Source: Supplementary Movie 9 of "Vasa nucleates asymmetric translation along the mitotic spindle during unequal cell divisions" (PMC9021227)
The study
The authors manipulate Vasa, an RNA helicase, in live Strongylocentrotus purpuratus embryos and test its role in local protein synthesis during equal and unequal cell divisions.

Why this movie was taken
It is the experimental half of an optogenetic test; the control lacks the LOV domain. The embryo was injected with mRNAs for Vasa-mCherry-LOV, Lifeact-ePDZ and TC-Vasa. Blue light (488 nm) makes LOV bind ePDZ; Lifeact binds actin, so the tool is designed to draw tagged Vasa to actin. Red (shown as magenta in the last frame) is Vasa-mCherry-LOV. Green is FlAsH-EDT2, a dye that reports translation of TC-tagged Vasa; it is not visible in the two frames checked. The embryo is filmed at the 8-16-cell stage, when vegetal cells divide into large macromeres and small micromeres. Images are 2D projections, about 1 min apart. A 'Pre-activation' card opens the movie; the last clock reads 7:10 (presumably min:s). Blue and orange circles are unexplained, probably measurement regions. Scale bar probably 10 µm, as in the figure.

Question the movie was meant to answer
Where are the tagged Vasa and the translation signal before and after blue light, as the cells divide?

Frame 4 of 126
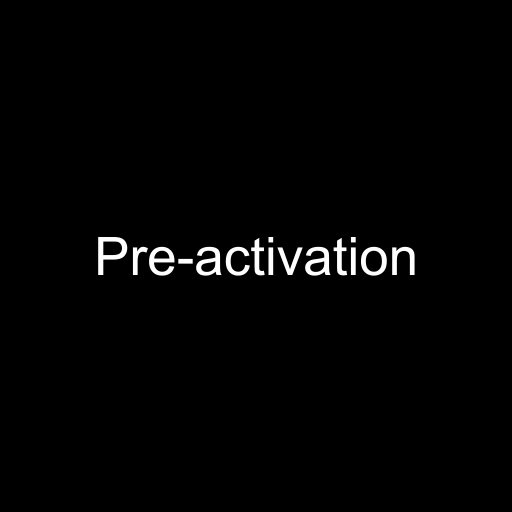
The system is a sea urchin embryo going from 8 to 16 cells. At this cleavage, the animal cells normally divide equally, while each vegetal cell places its spindle close to the vegetal cortex and pinches off a small micromere from a large macromere. In earlier work on this species, Vasa, a DEAD-box RNA helicase, gathers on the mitotic spindle and becomes enriched in the micromeres, where it is thought to promote translation of the mRNAs it binds.

The experiment asks whether moving Vasa also moves protein synthesis. In the dark, LOV hides its ePDZ-binding peptide, so Vasa-mCherry-LOV should be free to follow its usual partners. Blue light exposes the peptide, and Lifeact-ePDZ should then hold the tagged Vasa on actin, which is densest at the cell cortex. FlAsH on TC-Vasa would show where new protein accumulates, although exciting FlAsH near 488 nm would probably also trigger LOV, making a truly dark translation baseline hard to obtain.

The title card shows no cells, so Vasa's location and the division stage are still unknown. It says only that the coming images precede activation, when Vasa and actin should be uncoupled apart from any dark-state binding.

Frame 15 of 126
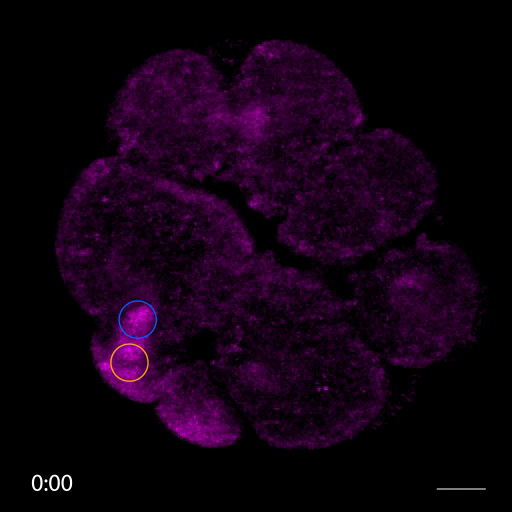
The embryo is already completing its unequal vegetal division, and Vasa-mCherry-LOV is richer in the two small cells, evidently micromeres, than in most of the macromere cytoplasm. In one vegetal pair, Vasa forms a compact focus on the macromere side and a broader patch in the budding micromere, joined by weaker signal across a narrowing boundary. This fits the two ends of a late-anaphase or telophase spindle set close to the vegetal cortex, although neither microtubules nor DNA are labelled. The circles probably compare these two ends.

Vasa's binding to spindle-associated partners probably places it at both poles, while the small cytoplasmic volume around the micromere pole would leave that daughter enriched. Fainter patches in other blastomeres may be spindle remnants or perinuclear Vasa. The macromere cortex carries only a weak rim, so actin is not holding most Vasa before activation. FlAsH signal is not visible, leaving translation unresolved.

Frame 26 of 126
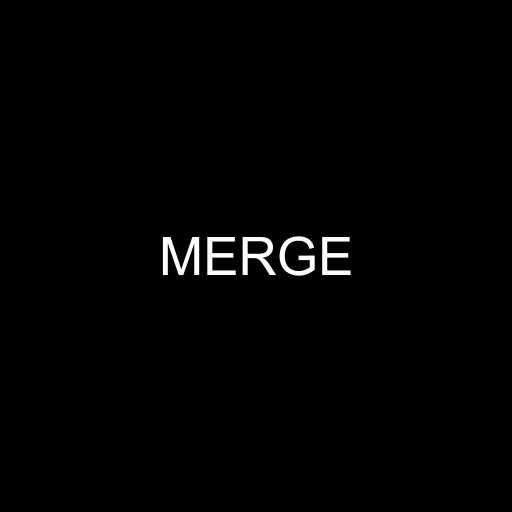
The embryo shows no visible change over this interval: the pre-activation image stays at 0:00, with Vasa-mCherry-LOV still at both ends of the unequal division and enriched in the micromeres. This single time point gives Vasa's starting distribution but not whether it was stable or already shifting as the division finished, so later changes could owe something to mitotic exit as well as to light.

The "MERGE" card presumably introduces Vasa-mCherry-LOV and FlAsH together. That comparison matters because TC-Vasa, judging by its name, has no LOV domain, so light should not tether it to actin directly. If FlAsH rose at the cortex along with Vasa-mCherry-LOV, translation may have moved there too. However, TC-Vasa is itself Vasa, so finished protein could also be carried along in shared RNA–protein complexes, or bind the spindle after being made elsewhere. Overlap alone would not separate synthesis from relocation.

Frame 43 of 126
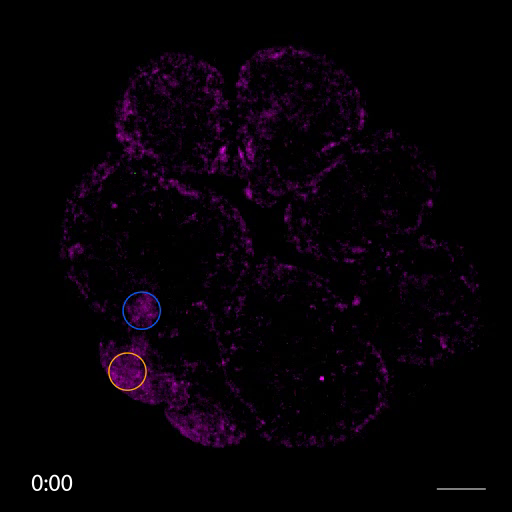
The dividing cells have moved on since the pre-activation image although the clock again reads 0:00, so this opens a second series, which the authors describe as filmed after photo-activation. A clear furrow now parts the two animal cells that shared a Vasa-rich bridge, and the macromere's focus lies about 14 rather than 10 µm from the micromere's Vasa centre, as expected for a division nearing mitotic exit.

Vasa-mCherry-LOV has changed too. Its diffuse cytoplasmic signal is much weaker, while a patchy rim lines the macromeres and animal-cell contacts. In the macromeres this rim is about four times the interior, against 1.2 to 1.6 times before. That is the direction expected of capture by Lifeact-ePDZ, but the whole embryo is also dimmer, so a change in imaging settings or focus may exaggerate it. Both micromeres stay Vasa-rich and the macromere keeps a dimmer focus.

FlAsH shows no pattern in the micromeres, at the spindle ends or along the cortex; one isolated speck is too little to interpret. Newly made TC-Vasa may be scarce, or its signal too weak to see here, so this does not show that translation is off.

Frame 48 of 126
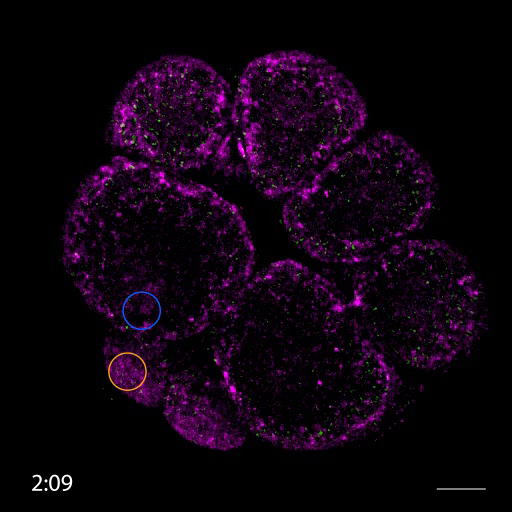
The macromere loses its Vasa-mCherry-LOV focus as cytokinesis advances, while Vasa signal grows at the cell periphery. The focus drops to about a third by 0:43, and the rims of macromeres and animal cells strengthen through 2:09, the direction expected if Lifeact-ePDZ captures light-exposed LOV on cortical actin. However, the interiors brighten at least as steeply, so the rim stands out no more than at 0:00 and fresh outward transfer is not shown.

Mitotic exit is enough to explain the focus loss: in the companion control without LOV, Vasa at the macromere poles also fades over a few minutes as the vegetal cells finish dividing. That control develops no Vasa rim, so the rim is the better sign of tethering. Both micromeres stay enriched, so any depletion there is incomplete.

FlAsH puncta become widespread by 2:09. They are densest in the animal cells and the macromeres' outer cytoplasm, with about as much signal per area in the micromeres as in the macromeres. This may report new TC-Vasa, yet both signals brighten almost everywhere, too quickly for new, mature mCherry alone, so imaging conditions probably contribute.

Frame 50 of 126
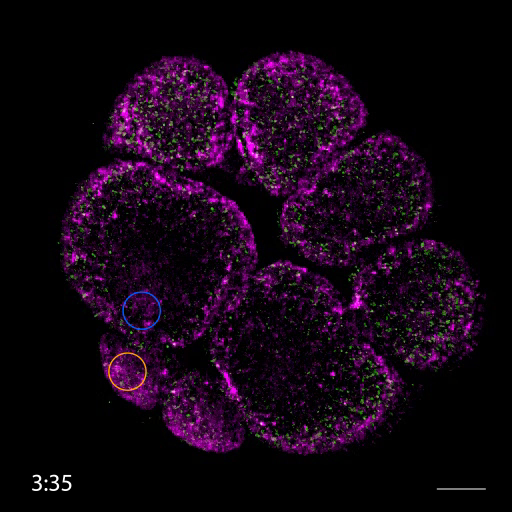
The blastomeres are gaining FlAsH signal while Vasa-mCherry-LOV stays at their edges, as continued actin tethering would predict. Vasa's rim strengthens modestly around the macromeres and along animal-cell contacts, but the interiors rise about as much. The macromere focus does not re-form, though a spindle dismantled at mitotic exit would not re-form either. The micromeres still hold diffuse Vasa, so whatever tethering occurs leaves much of their pool in place.

FlAsH puncta multiply steadily through 3:35. In the macromeres they favour the outer cytoplasm, but two animal cells are filled with them. The micromeres gain about as much per area as the macromeres and less than most animal cells, although they hold more diffuse Vasa, so Vasa abundance alone does not predict signal. Many puncta lie beside Vasa patches, but the two channels are offset by about 1.4 µm; even allowing for that, puncta and Vasa match only weakly.

Translating full-length Vasa probably takes several minutes in sea urchin embryos, so this rise may largely reflect chains begun before light, or dye binding and imaging gain, rather than translation newly started at the cortex.

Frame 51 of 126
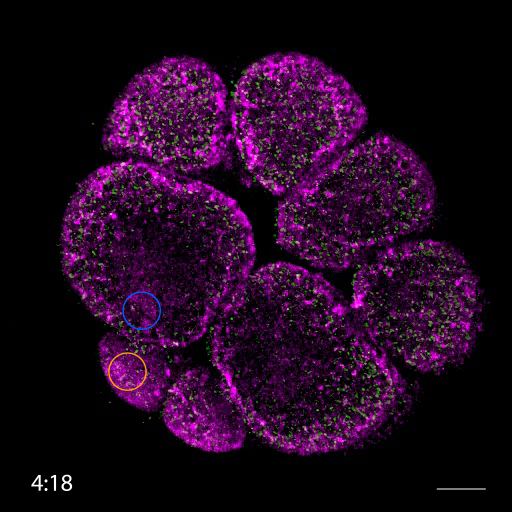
The blastomeres keep Vasa-mCherry-LOV at their edges, and by 4:18 the band around both macromeres and along the animal-cell contacts is stronger and more continuous. However, the rims brighten by about half while the macromere interiors double, and the animal-cell cytoplasm and micromeres rise too. Tethering should move a fixed pool outward and deplete the interior, so a rise everywhere within 43 s points to a change in focus or detection, because new mCherry matures too slowly. If the rim is tethered Vasa, a large untethered pool remains, perhaps because Lifeact-ePDZ sites are limited.

FlAsH continues its steep climb in every cell, including the micromeres, although strengthening Vasa hides part of the gain. TC-Vasa accumulation or dye binding could both produce this. Puncta coincide with Vasa only weakly, even allowing for the offset between channels, so this is poor evidence that translation follows Vasa to the cortex. The micromeres remain Vasa-rich, and the former macromere focus stays dispersed.

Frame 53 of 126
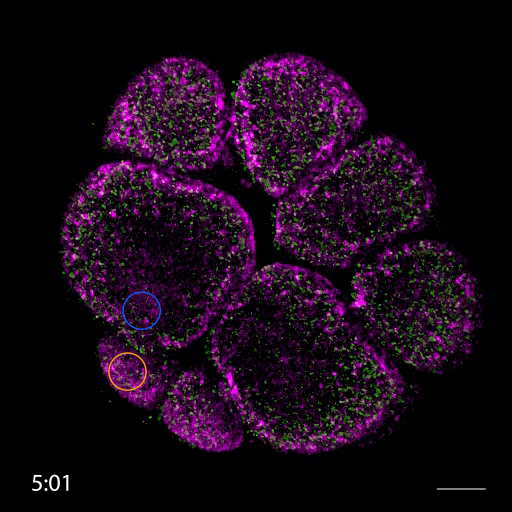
The blastomeres keep Vasa-mCherry-LOV at the cortex while the diffuse signal inside them fades, so the rim stands out more sharply, especially on the macromere edge facing the central cavity. That contrast fits tethered Vasa being held by actin, but the rim also dims, by about a fifth, so this interval does not show a fresh outward transfer. The interior rise at 4:18 now looks like a transient fluctuation, probably in detection, rather than a growing untethered pool.

FlAsH rises in every cell as Vasa signal falls, so its puncta become more conspicuous. A focus shift alone would not readily drive the two signals apart; TC-Vasa may be accumulating, though slow dye binding could add and less masking by Vasa makes the puncta easier to see. Many puncta are spread through the cytoplasm inside the rim, so synthesis is not shown to follow Vasa onto actin. The micromeres dim by about a quarter but remain Vasa-rich, and their FlAsH is now at least as strong per area as the macromeres'.

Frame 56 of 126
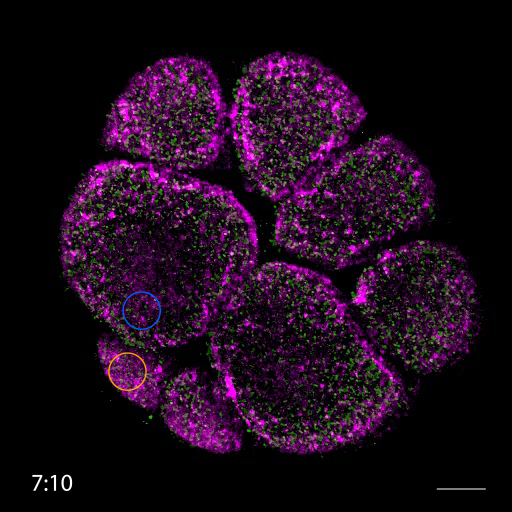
The blastomeres hold Vasa-mCherry-LOV at the cortex through 7:10, as expected if LOV stays bound to Lifeact-ePDZ under continuing light. The macromere edge facing the cavity and the animal-cell contacts stay lined with Vasa, as does a patch where one macromere meets its micromere, possibly an actin-rich contact or division remnant. Rim and cytoplasm dim together toward 6:27 and brighten together at 7:10, so this is probably fluctuating detection, not new recruitment. The compact macromere focus never returns, while both micromeres stay Vasa-rich: redistribution is clear in the macromere but incomplete in the embryo.

FlAsH keeps rising slowly and levels off while Vasa fluctuates, so it is not simply following detection of Vasa; TC-Vasa may be nearing a steady amount, or dye binding may be slowing. Puncta remain scattered through the cytoplasm. Much of their pattern carries over from one time point to the next, so they are not just noise, although it drifts over minutes and does not form a thin cortical layer. The companion control without LOV makes no Vasa rim and concentrates FlAsH in the micromeres. The rim and the wide FlAsH distribution are therefore both unusual, but Vasa's cortical enrichment is better supported than synthesis at the cortex.

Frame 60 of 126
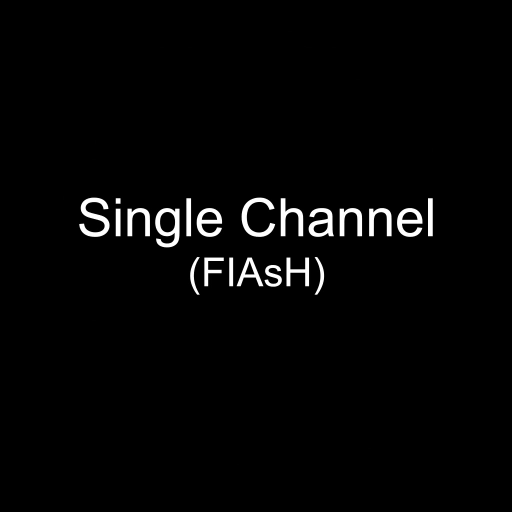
The embryo is not shown here, so the state of its cells is unchanged from 7:10. The card announces FlAsH alone, which should show where TC-Vasa signal lies without Vasa-mCherry-LOV masking or colouring it.

If synthesis followed tethered Vasa to actin, FlAsH should itself build a cortical rim after light and gain there relative to the cell interior. If TC-Vasa is made throughout the cytoplasm, or spreads quickly once made, the puncta should stay scattered. The macromere-to-micromere comparison matters too, because the companion control without LOV concentrates FlAsH in the micromeres, whereas the merge here shows it in all cells.

FlAsH brightens on binding tetracysteine tags, so it marks accumulated protein as well as recent synthesis, and it also binds endogenous cysteine-rich proteins (cited in PMC3037950). At 7:10 a few puncta lay at or just outside the animal cells' cavity-facing edges, but the FlAsH image is offset from the Vasa image by about 1.4 µm in that direction, so they may belong inside those cells.

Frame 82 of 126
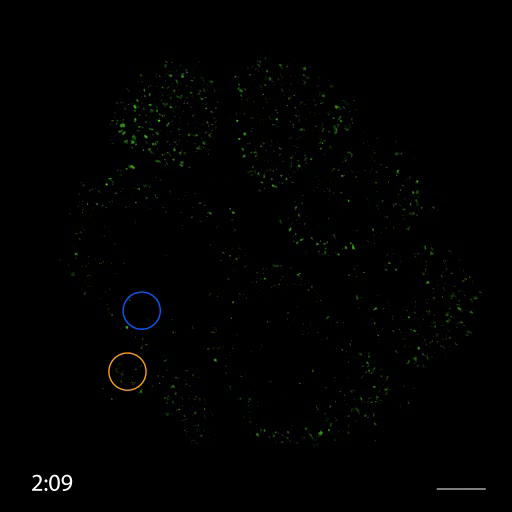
The blastomeres show FlAsH signal in every cell by 2:09, after almost none at 0:00. The signal appears gradually and accelerates through 0:43 and 1:26, rather than jumping. TC-Vasa made earlier should already have been labelled, so the blank start probably means that faint signal lay below what the display shows, and a change in detection or focus may add to the rise.

The distribution says more. The macromeres carry puncta mainly in their outer cytoplasm and leave a broad, nearly empty interior, including the circled site of the former Vasa focus. That fits TC-Vasa being made or held near the actin-rich cortex, but the band is deeper than a thin cortical layer, and nuclei or light scattering by yolk could also darken the interior. Two animal cells are filled with puncta, perhaps because the projection includes their surface cortex, while a third is still mainly peripheral.

The circled micromere contains several faint puncta, more than the macromere circle. Its signal is within the range of the animal cells and below only the brightest, so abundant Vasa does not bring a matching excess of FlAsH.

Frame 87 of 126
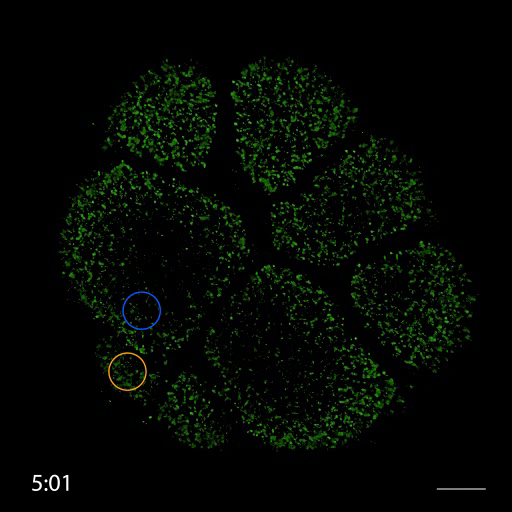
The blastomeres accumulate FlAsH signal in every cell through 5:01, steeply for most of the interval; only the richest animal cell is clearly slowing by the end. The rise is steady and does not follow the Vasa-mCherry-LOV fluctuation. Ongoing TC-Vasa synthesis could produce it, as could slow FlAsH binding to existing protein or drifting detection.

The macromeres fill their outer cytoplasm first, then gain smaller, sparser puncta deeper inside, including a few at the former Vasa focus. TC-Vasa may be made peripherally and spread inward, but a uniform rise would also bring a weaker interior pool into view. The broad band, without a sharp rim, suggests that most signal is not locked to cortical actin. The circled micromere gains clearly and is now brighter than the macromere average and within the range of the animal cells, above two of them and below the other two. The micromere's lead is small, so Vasa abundance still predicts FlAsH poorly.

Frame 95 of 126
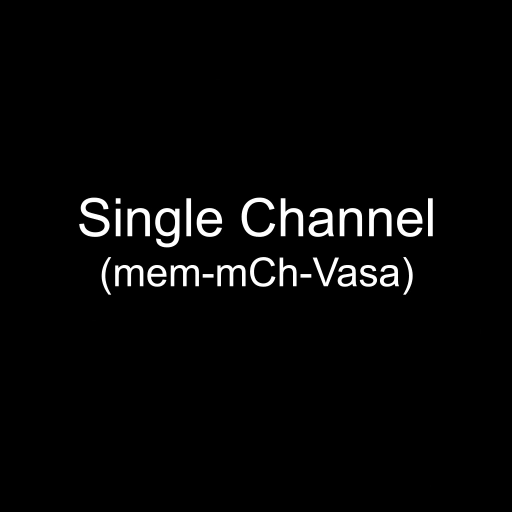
The blastomeres gain FlAsH only slowly from 5:01 to 7:10, as if the pool of labelled TC-Vasa is nearing a plateau, through balanced synthesis and loss or because dye binding is slowing. The macromeres gain most, about a third, and their interiors still acquire fine puncta, so their empty centres shrink without becoming as rich as the outer cytoplasm. The circled micromere gains about a fifth and ends close to the animal cells. In the companion control without LOV, FlAsH instead builds up mainly in the micromeres, so its wide distribution here may reflect Vasa drawn away from its usual sites.

Coarser patches at the macromere's edge and along animal-cell edges persist through 7:10. Some TC-Vasa may therefore be held near cortical actin, perhaps in complexes with tethered Vasa, while most signal remains cytoplasmic. FlAsH matches Vasa-mCherry-LOV only weakly at fine scale, so bleed-through is unlikely to be its main source.

The next channel is labelled "mem-mCh-Vasa", which conflicts with the described construct. The control movie carries the same card, so the label is probably a leftover. A constitutively membrane-bound Vasa would need no light to form a rim, so the micromere pools and the macromere focus are the features to check.

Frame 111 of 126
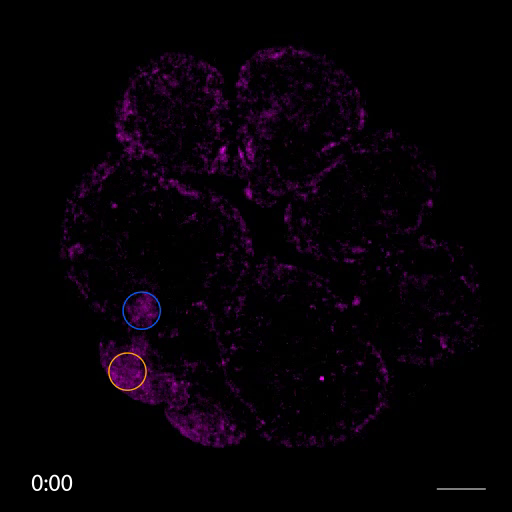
The embryo is back at 0:00 of the post-activation series, and the Vasa channel alone shows where that series starts: Vasa-mCherry-LOV fills both micromeres and holds a compact focus in one macromere, with a short tongue of signal reaching from the micromere toward it. A constitutively membrane-anchored Vasa should outline cells rather than concentrate in these interior pools, so the "mem-mCh-Vasa" label, which the no-LOV control also carries, is probably left over from another movie.

The patchy rim and bright animal-cell contacts are already present and stand out far more than in the pre-activation image, where the rim barely exceeded the cytoplasm. Some recruitment to actin may therefore have happened before this image, although its overall dimness means that imaging settings or focus also changed.

The second macromere has no comparable focus, although its presumed micromere is Vasa-rich. Before activation it held a faint patch near that micromere, so its division was probably slightly ahead and its Vasa already dispersing as the spindle disassembled. That strengthens mitotic exit as an explanation for the first macromere's later loss.

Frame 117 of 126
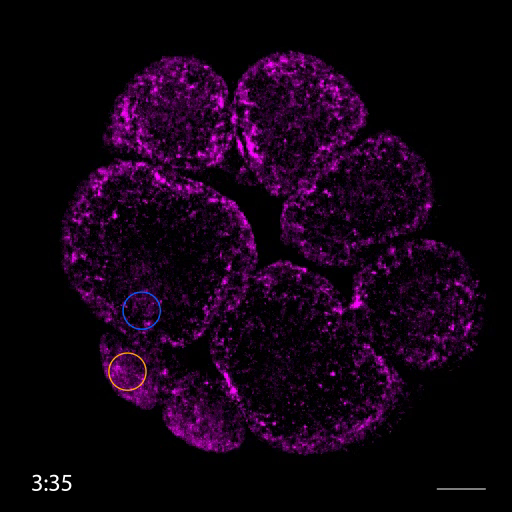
The macromere has cleared Vasa-mCherry-LOV from its compact focus by 3:35, while the periphery of both macromeres and the animal-cell contacts has brightened about fourfold over the starting rim. Their interiors have brightened in at least the same proportion, so the rim stands out no more than at 0:00: the cortex holds its share of Vasa rather than visibly drawing more from the cytoplasm. The tongue of Vasa reaching from the micromere has also gone and a dark gap separates parts of the two daughters, so cytokinesis has advanced, and spindle breakdown may account for the focus loss, as it does in the control without LOV.

The circled micromere stays about as rich as before and the second nearly doubles, while other blastomeres brighten more, so the micromeres' relative enrichment falls. A uniform detection gain alone would have brightened all alike. Micromere loss hidden by gain, or a shift in focal depth, is more likely than export across a closing division. Their Vasa remains diffuse, strongest toward the outer side and without a distinct rim, perhaps because local partners hold it or tether sites are few.

The macromere band is about 4 µm deep, thicker than a typical actin cortex, so it probably includes subcortical cytoplasm or projected curved surface.

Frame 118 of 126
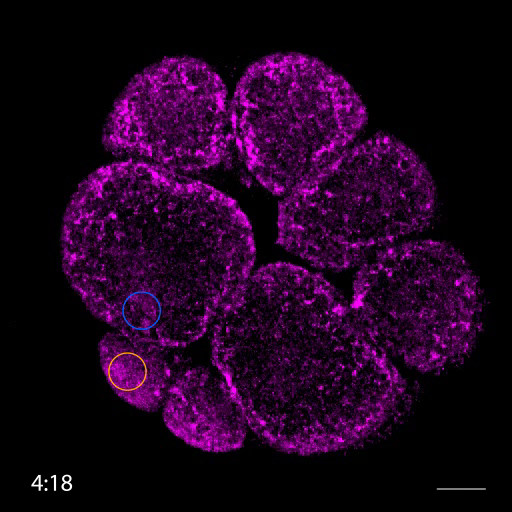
The blastomeres keep Vasa-mCherry-LOV along their edges, but this interval shows no clear further transfer to actin. The rim strengthens by about half on the macromeres and the animal-cell contacts, while the macromere interiors double and the animal-cell cytoplasm brightens too. Continued tethering of a fixed pool should deplete those interiors. Because this is the Vasa channel alone, overlaid FlAsH cannot explain the interior gain, and a 43 s rise in so many cells points to detection or focus: retention is supported, but fresh recruitment is not.

Both micromeres brighten by about half, like the rims of the other cells, and keep mostly diffuse Vasa with a few patches at their edges. They keep pace with the rims and lose ground only against the interiors of the larger cells, so this is probably not export from the micromeres. The macromere's compact focus stays absent, as either persistent tethering or completed spindle breakdown would predict.

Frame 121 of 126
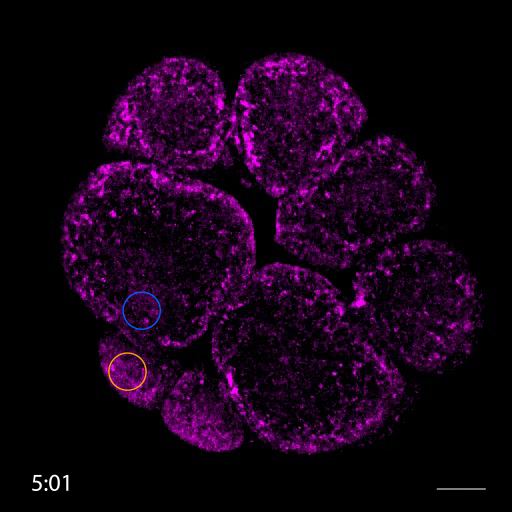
The blastomeres retain Vasa-mCherry-LOV at the cortex while the diffuse signal inside the animal cells and macromeres falls by about a third, partly reversing the rise at 4:18. The rim dims less, by about a fifth to a quarter in most cells, and many coarse patches along the animal-cell contacts keep their places, so this Vasa is probably bound to a stable scaffold such as cortical actin rather than freely diffusing. Only small sites gain, chiefly a thin cavity-facing edge of one animal cell and the patch where the second macromere meets its micromere. These could be local recruitment, but they are too small to account for the interior loss, which more likely reflects detection, focus or bleaching.

The micromeres fade by about a quarter, like the rims and less than the interiors of the larger cells, so they follow the embryo-wide fluctuation rather than losing Vasa of their own. Their Vasa stays diffuse, without a continuous rim, which suggests that tethering is weaker or limited there. The macromere focus remains absent.

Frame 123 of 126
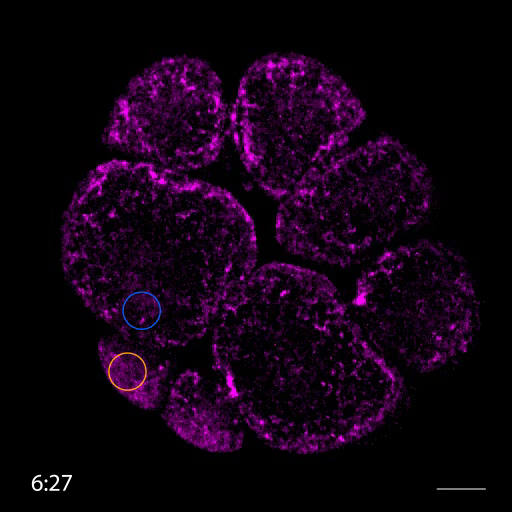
The macromeres and animal cells keep a stable cortical pool of Vasa-mCherry-LOV while their signal thins further, mostly between 5:44 and 6:27. The coarse patches at animal-cell contacts and at the second macromere–micromere junction hold their places, and the macromere's cavity-facing rim stays visible but narrows. In the macromeres rim and cytoplasm fade together, by about a sixth to a fifth; only two animal cells keep their rim clearly better than their interior. This favours retention on actin over new recruitment, and bleaching or a shift in focus probably contributes. The first macromere's vegetal edge becomes fainter and broken.

The second micromere shows a thin, incomplete Vasa edge around a darker region on its inner side, while its outer half stays filled. That could be limited actin tethering, a re-forming nucleus excluding Vasa, or a changed focal plane. The circled micromere remains diffuse and Vasa-rich, so depletion there is still incomplete.

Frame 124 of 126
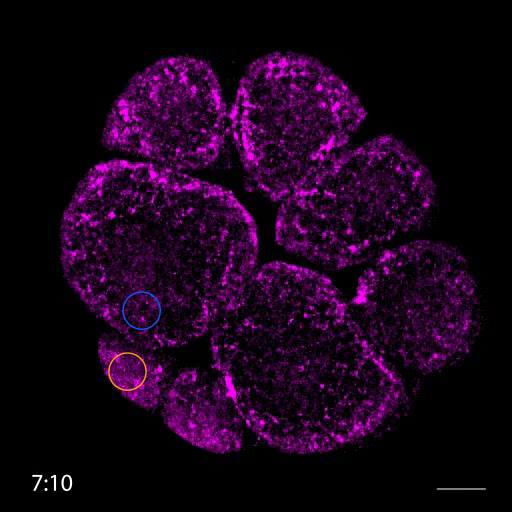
The macromeres and animal cells end the series still holding Vasa-mCherry-LOV at the cortex, with the same coarse patches at the animal-cell contacts and the second macromere–micromere junction, as expected for Vasa bound to a stable actin scaffold. The diffuse signal inside these cells recovers within 43 s and the macromere's cavity-facing rim broadens again, so the interval shows no net outward transfer. Bleaching does not reverse this way, so it cannot be the main cause of the earlier interior loss; focus or detection is likelier.

The second micromere brightens with the rest but still shows a thin, incomplete edge around its darker inner region, so limited tethering or a re-forming nucleus remains possible there. Both micromeres remain diffusely Vasa-rich, and no compact focus returns in the first macromere. The companion control without LOV forms no Vasa rim, so light-driven tethering is a plausible cause of the lasting cortical Vasa. It does lose its macromere-pole Vasa at mitotic exit, so the focus loss needs no tethering, and most micromere Vasa appears untethered.

